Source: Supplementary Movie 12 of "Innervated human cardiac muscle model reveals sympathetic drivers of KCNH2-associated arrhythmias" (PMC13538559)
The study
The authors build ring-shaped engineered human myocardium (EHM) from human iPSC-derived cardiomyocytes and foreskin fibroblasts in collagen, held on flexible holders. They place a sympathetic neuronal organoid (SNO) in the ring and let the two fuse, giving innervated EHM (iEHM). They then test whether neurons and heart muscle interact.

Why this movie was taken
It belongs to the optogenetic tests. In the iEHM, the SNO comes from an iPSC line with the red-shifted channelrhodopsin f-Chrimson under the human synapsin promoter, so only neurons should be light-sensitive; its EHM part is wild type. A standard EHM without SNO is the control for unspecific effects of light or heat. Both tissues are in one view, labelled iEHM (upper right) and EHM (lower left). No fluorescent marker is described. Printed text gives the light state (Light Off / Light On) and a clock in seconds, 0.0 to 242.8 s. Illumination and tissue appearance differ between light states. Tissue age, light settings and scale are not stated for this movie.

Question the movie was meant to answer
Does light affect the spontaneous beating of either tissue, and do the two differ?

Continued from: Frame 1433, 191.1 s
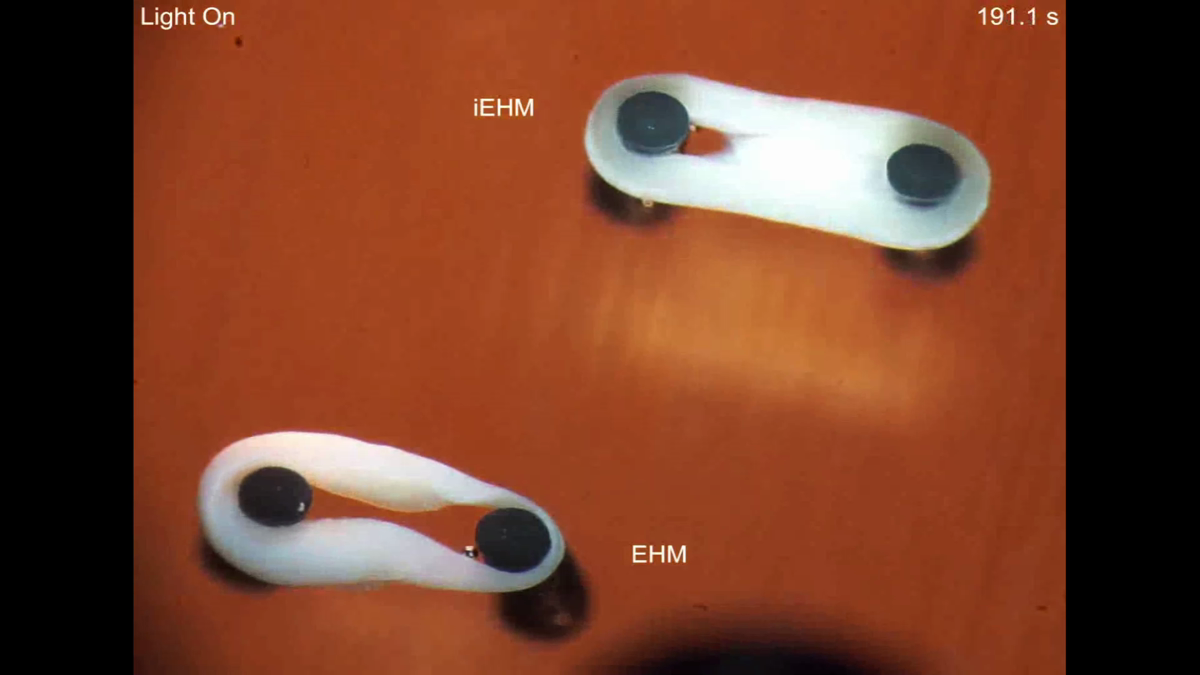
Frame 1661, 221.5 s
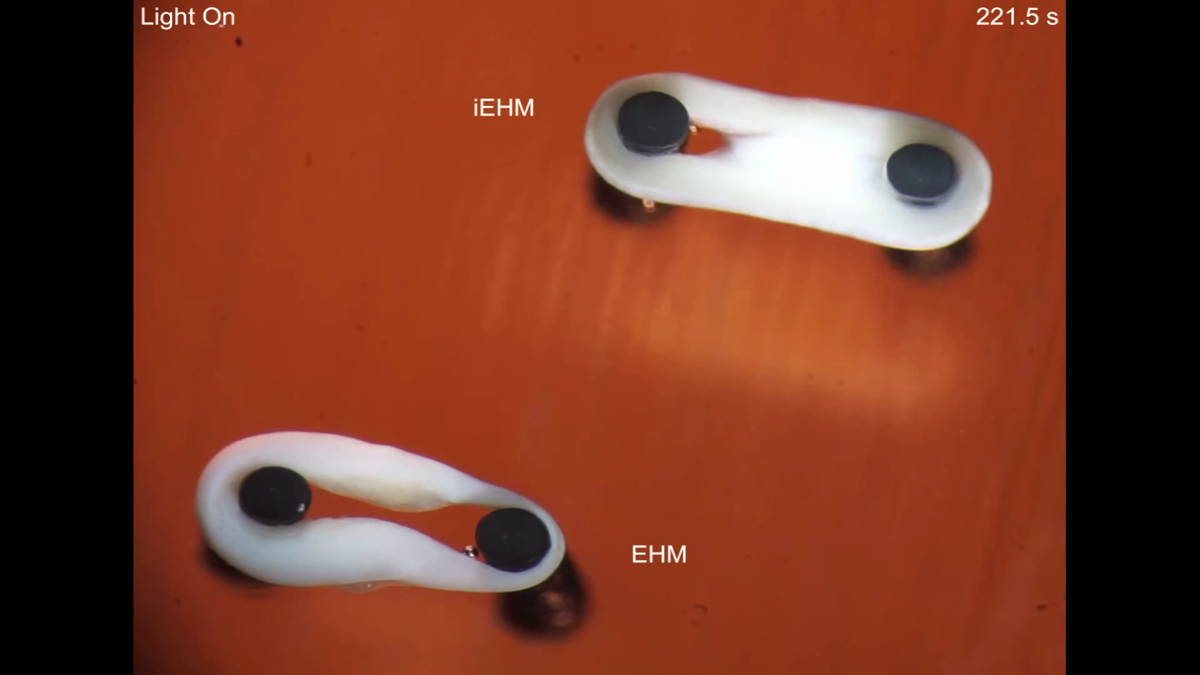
Light drives the iEHM muscle fast again, reproducing the first trial, while the EHM stays slow. The iEHM twitches at 192.6, 194.8 and 197.4 s and on through 219.3 s: 11 beats here, mostly about 2.7 s apart, against 12 to 32 s without light. Each beat draws the holders inward, narrows the lumen gap and shortens the ring by up to about 4%, and calcium reuptake and holder recoil restore full length before the next.

The EHM beats only three times, at 192.1, 202.8 and 214.0 s, about 11 s apart and so as slow as just before the light. Its steadiness under the same illumination argues strongly against general warming or a direct effect of light on cardiomyocytes, since either should speed it too.

The repeat makes neuronal pacing of the iEHM by f-Chrimson neurons the best explanation, probably through noradrenaline raising cAMP in pacemaking cells, although neither is visible. Twitches are no larger than before stimulation, so the clear effect is on rate.

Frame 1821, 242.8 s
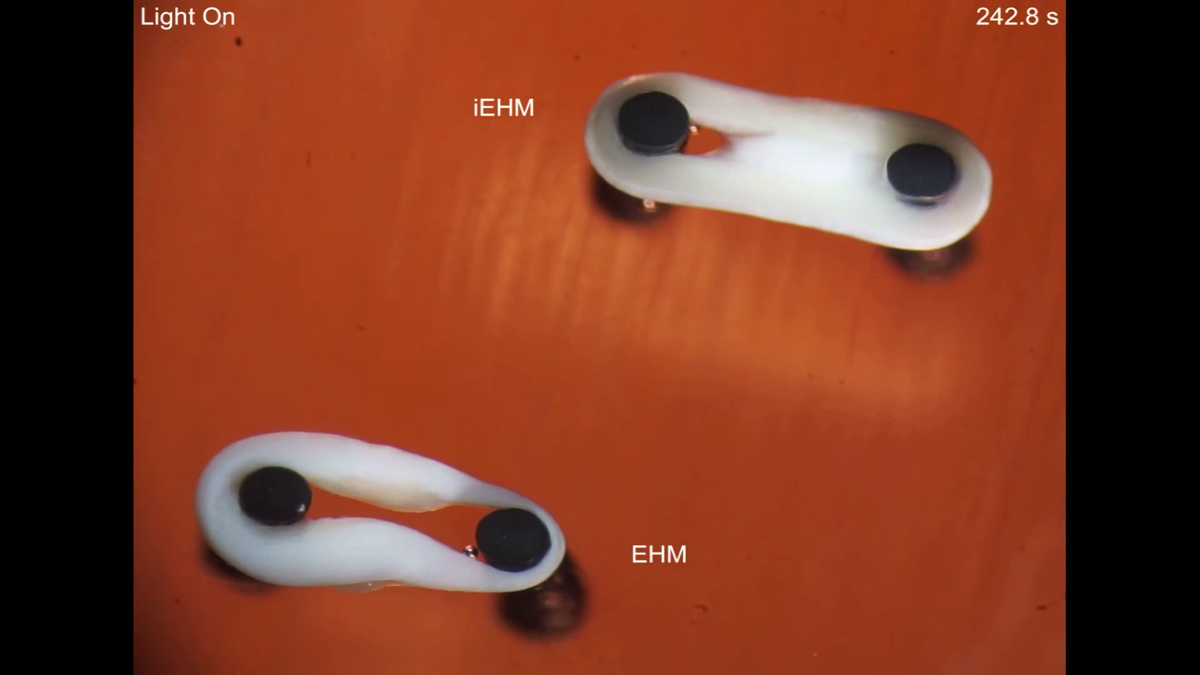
The iEHM muscle still beats faster than the EHM under continuing light, but its pace eases as in the first trial. It twitches at 223.1, 226.3, 230.0, 234.3 and 238.5 s, so its intervals lengthen from about 3 to more than 4 s, and it has just gone a further 4 s at rest by 242.8 s. Neurons firing less, falling transmitter release or desensitising receptors could explain this fade; slow dimming of the front light, slight by the end, might also contribute.

The EHM beats at 224.7 and 235.3 s, keeping its interval near 11 s. By 239.1 s calcium reuptake and holder recoil have long restored its full length.

In this second light period the iEHM makes 17 beats in about 54 s and the EHM five. Both rings end at their starting length, without contracture. Light thus speeds only the tissue that contains f-Chrimson neurons, twice in the same preparation, which strongly supports functional drive from neurons to heart muscle. That noradrenaline and beta-adrenoceptors carry it is likely but would need a blocker to show.

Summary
In both rings, coupled iPSC-cardiomyocytes probably pace themselves: an action potential spreads, calcium drives a whole-ring twitch, and calcium reuptake and holder recoil restore length within about a second. Shortening was about 4 to 5% at its largest. During the first minute without light both beat slowly, about every 7.5 s (seven iEHM beats, nine EHM beats), usually not together.

Under strong light, from about 61.9 to 121 s, the iEHM sped up to one beat every 2 to 4 s (20 beats, from 62.4 to 120.1 s), while the EHM kept its 7 s rhythm (eight beats). After light off the iEHM paused for 32 s and made only three beats (152.1, about 170.5 and 182.5 s); the EHM made seven, its intervals lengthening from about 8 to 11 s. When light returned near 188.9 s the iEHM twitched at 189.5 s and again ran at about 2.7 s, easing to about 4 s (17 beats), while the EHM stayed near 11 s (five beats). Both recoiled fully throughout. Neuronal firing and noradrenaline release, the probable route, were never directly visible.

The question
The movie answers this: light speeds the spontaneous beating of the iEHM and not that of the EHM. The iEHM rate rose from about 7 to about 20 beats per minute in the first light period, fell to about 3 without light, and rose to about 19 in the second. The EHM ran at about 9, 8, 6 to 7 and 5 to 6 beats per minute over the same periods, a slow drift that did not follow the light. The repeat, and the unlit pause between, make chance unlikely, and the EHM beside it argues against direct light or heat effects. The expected explanation is f-Chrimson neurons driving the muscle. The movie shows one iEHM and one EHM, and does not itself show that the drive is noradrenergic. In other human co-cultures, light on channelrhodopsin-bearing sympathetic-like neurons also raised beating, and propranolol blocked it [PMC7289887]. Twitch size and duration did not clearly change, so the visible effect is on rate.

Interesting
1. The iEHM fell silent for 32 s after the first light period, then recovered over intervals of 18 and 12 s. I am confident of the pause, not of its cause: overdrive suppression of the muscle pacemaker, loss of background nerve drive, or an inhibitory transmitter. Test by pacing the iEHM electrically at the same rate for a minute without light, and by repeating the light with beta-blockade or tetrodotoxin.

2. Both light onsets were followed by an iEHM beat about half a second after bright light arrived (62.4 and 189.5 s). The first fell within the normal spacing, so chance is possible; a fast neural trigger would be quicker than the rate change usually expected from cAMP. Test with many randomly timed pulses and f-Chrimson-negative SNOs.

3. The fast pace eased in both trials, from about 2.7 s to about 4 s between beats. Neuronal adaptation, falling transmitter release or receptor desensitisation could explain it, and light dimmed slightly late in the second. Test with calcium imaging of the neurons during light and with a bath beta-agonist.

4. Every iEHM beat in darkness followed an EHM beat, by 0 to 4 s, and the three after the pause by 0 to 1.6 s. Similar rates make this quite possible by chance, and many EHM beats had no iEHM partner. Confidence in any coupling is low; test by recording the tissues in separate dishes.

